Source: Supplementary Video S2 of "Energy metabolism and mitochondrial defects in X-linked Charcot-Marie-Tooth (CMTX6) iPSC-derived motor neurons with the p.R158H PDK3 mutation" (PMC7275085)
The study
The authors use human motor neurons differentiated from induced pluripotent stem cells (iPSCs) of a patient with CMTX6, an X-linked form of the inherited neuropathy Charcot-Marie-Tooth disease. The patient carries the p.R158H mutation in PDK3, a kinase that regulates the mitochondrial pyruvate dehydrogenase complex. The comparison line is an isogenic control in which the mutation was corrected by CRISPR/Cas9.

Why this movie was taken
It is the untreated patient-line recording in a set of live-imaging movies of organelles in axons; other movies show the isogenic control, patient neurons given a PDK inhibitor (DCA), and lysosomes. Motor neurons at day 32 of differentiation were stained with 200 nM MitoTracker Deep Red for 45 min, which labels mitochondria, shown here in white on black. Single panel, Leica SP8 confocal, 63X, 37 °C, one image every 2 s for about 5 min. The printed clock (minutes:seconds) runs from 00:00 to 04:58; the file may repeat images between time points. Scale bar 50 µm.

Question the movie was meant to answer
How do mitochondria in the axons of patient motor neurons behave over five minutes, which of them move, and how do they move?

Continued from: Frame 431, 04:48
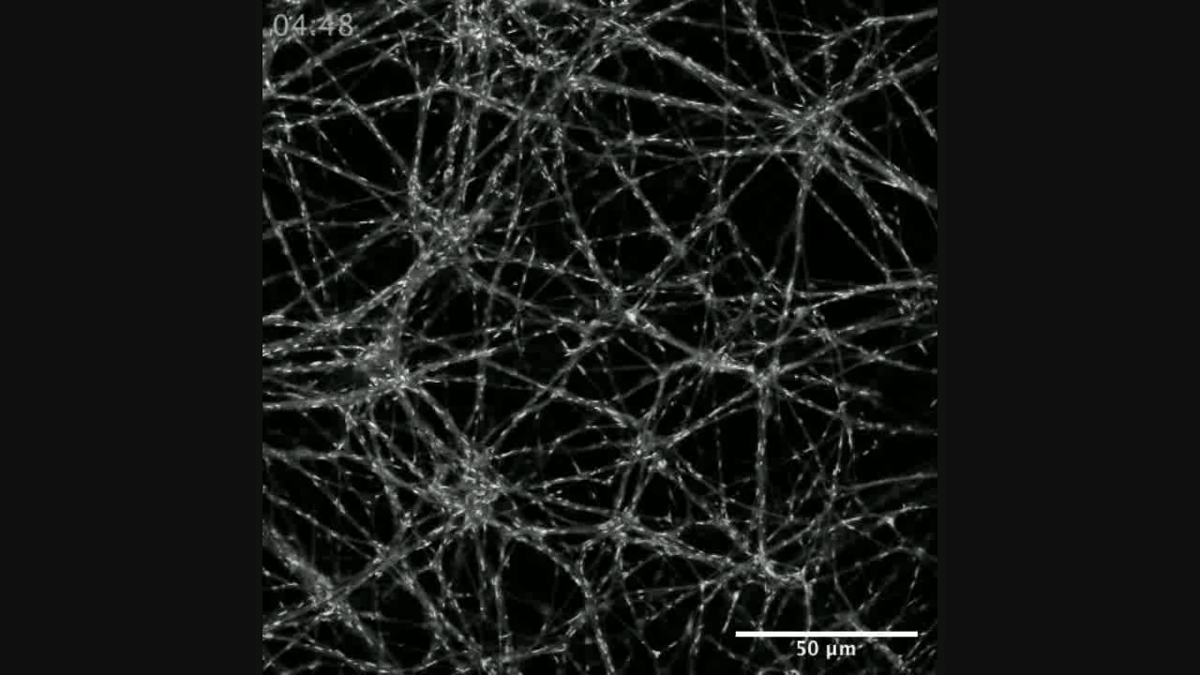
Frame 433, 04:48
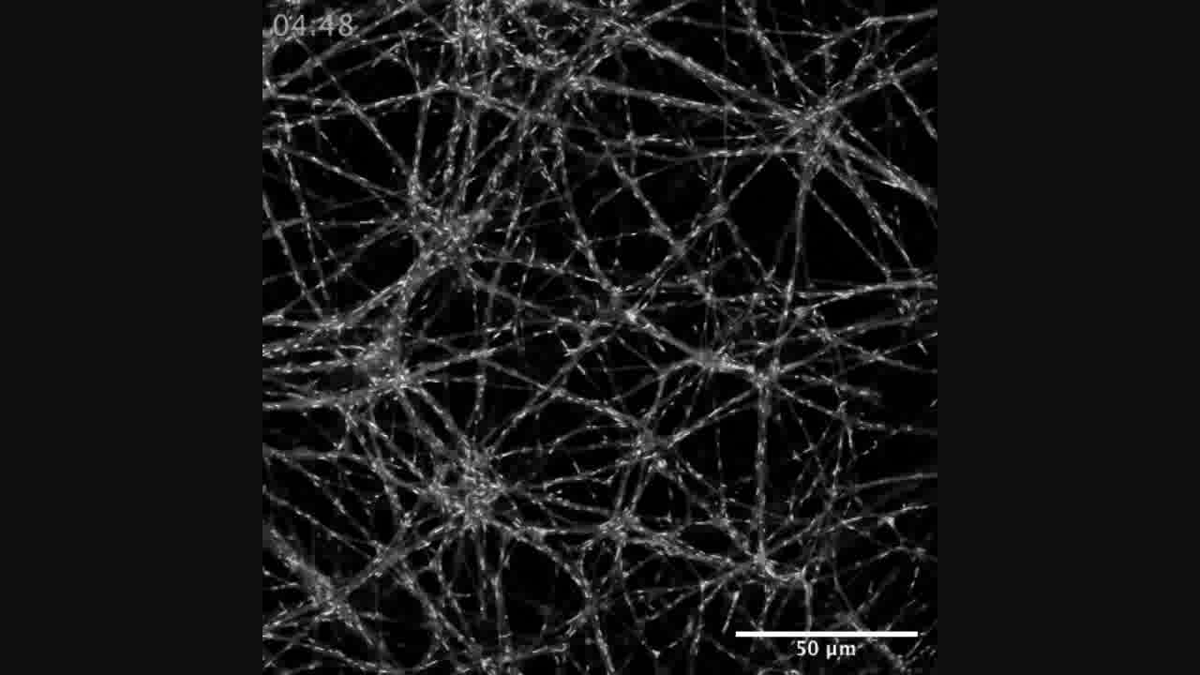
The mitochondria in these axons show no new movement, because the clock stays at 04:48 and the file is repeating that moment. The bright group at the crossing near the centre of the mesh and the rods along the fascicle leaving it keep their places in both copies, as do the gaps on the sparse axons around them. The darker, blockier haze between rods comes from video compression, so it is neither depolarization nor dye loss.

Because no time has passed, the stops at the crossing and on the fascicles cannot be counted as any longer. The faintest rods on thin axons soften or merge between the copies, so small changes of that kind should not be read as motor activity. A mitochondrion that advances step by step along one axon, as on the thin axon leaving the thick fascicle since 04:38, is a different kind of change and remains good evidence for transport in these patient axons.

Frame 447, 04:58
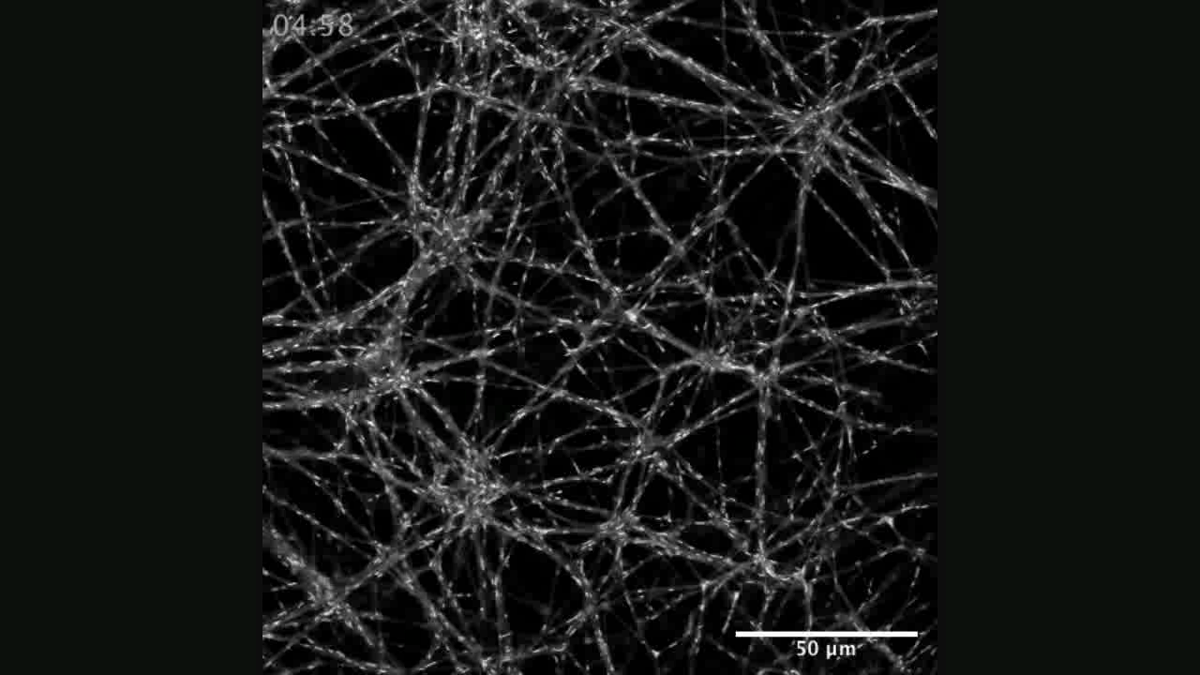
The patient axons end the recording with most mitochondria docked or paused, the axonal scaffold fixed and a few organelles still moving. The mitochondrion on the thin axon below the thick fascicle covers another 7 µm by 04:54, at about 1 µm per second, while the bright group at the central crossing, the forked pair and many rods in the large knots hold their places.

Across five minutes, the axons stay stocked with short, separate mitochondria, without visible clearing or pile-up. The movie shows a large stationary pool and a small mobile one, which makes runs of roughly 10 to 40 µm at about 0.5 to 1.5 µm per second, in both directions, with pauses of several seconds; kinesin and dynein probably drive them. PDK3 R158H therefore neither abolishes mitochondrial movement nor prevents fast, long runs. It could still lower the number of mitochondria that engage. The isogenic recording, which shows more runs in a field of similar size, points that way, but one field per line cannot establish it.

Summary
In axons, kinesin and dynein move mitochondria along microtubules, while docking proteins such as syntaphilin hold others where they supply ATP and buffer calcium. These patient axons start at 00:00 well stocked with short, separate, dye-retaining mitochondria, crowded where fascicles meet. Most stay parked: on average about 82% of rods are still matched at the same place after 10 seconds and 72% after 40 seconds. Past them, a small mobile pool makes clear runs from the first seconds. One mitochondrion covers 26 µm by 00:22; another crosses a nearly bare curved axon at 00:18–00:36; two cover about 37 µm along the same axon, at 02:34–03:02 and 04:12–04:38. Some pause and restart, as on the marginal axon at 01:22–01:30. A forked pair of mitochondria at a branch, a compact cluster beside a crossing neurite and a packed stretch on a fascicle all persist for the whole recording. At 04:58 the axons remain evenly stocked, with no obvious clearing, pile-up or fragmentation, so a slow imbalance in traffic would have gone unseen.

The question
The movie answers this largely. Most mitochondria are docked or in long pauses. A few run along thin axons and some fascicles, typically 10–40 µm at 0.5–1.5 µm per second, in either direction along paths such as the curved axon (one way at 00:18–00:36, back at 03:00–03:18). Some runs are continuous, others interrupted by stops of several seconds. Outward and return traffic cannot be named, because no cell body is identified. PDK3 R158H therefore does not abolish movement or fast runs. Counting only bright, steadily directed runs of at least 5 µm gives 23 in this field against 54 in the isogenic control, with similar typical speed (about 0.8–0.9 µm per second) and no excess of rods in the control. This fits fewer mitochondria engaging motors rather than slower motors. It is one field per line, and these counts miss faint or crowded runs; the DCA-treated patient field shows only 10, so differences between fields or cultures may be large.

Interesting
First, traffic runs both ways along single thin paths, and on a thin axon through the packed fascicle a mitochondrion stops near 01:50 and one leaves back along the path near 02:00. The movements are certain; whether it is one organelle reversing is not. Photoactivating a single mitochondrion, with a microtubule plus-end marker to give axon polarity, would tell a switch between kinesin and dynein from an exchange.

Second, mitochondria run past, and through crossings with, long-lived stationary groups without being caught, so crowding alone probably does not immobilise them. The persistence of the fork and the compact cluster is fairly certain; anchoring is a guess. Syntaphilin, synaptic and microtubule staining, or syntaphilin knockdown, would test it.

Third, the patient field has fewer runs at ordinary speed than the isogenic one. A metabolic effect on starting or sustaining runs is possible, since R158H makes PDK3 overactive and ATP falls in patient-derived cells (PMC8682796), but culture density and field choice are not excluded. Many blinded fields and differentiations, with axonal ATP and mitochondria imaged together and DCA added to the same axons, would separate these.

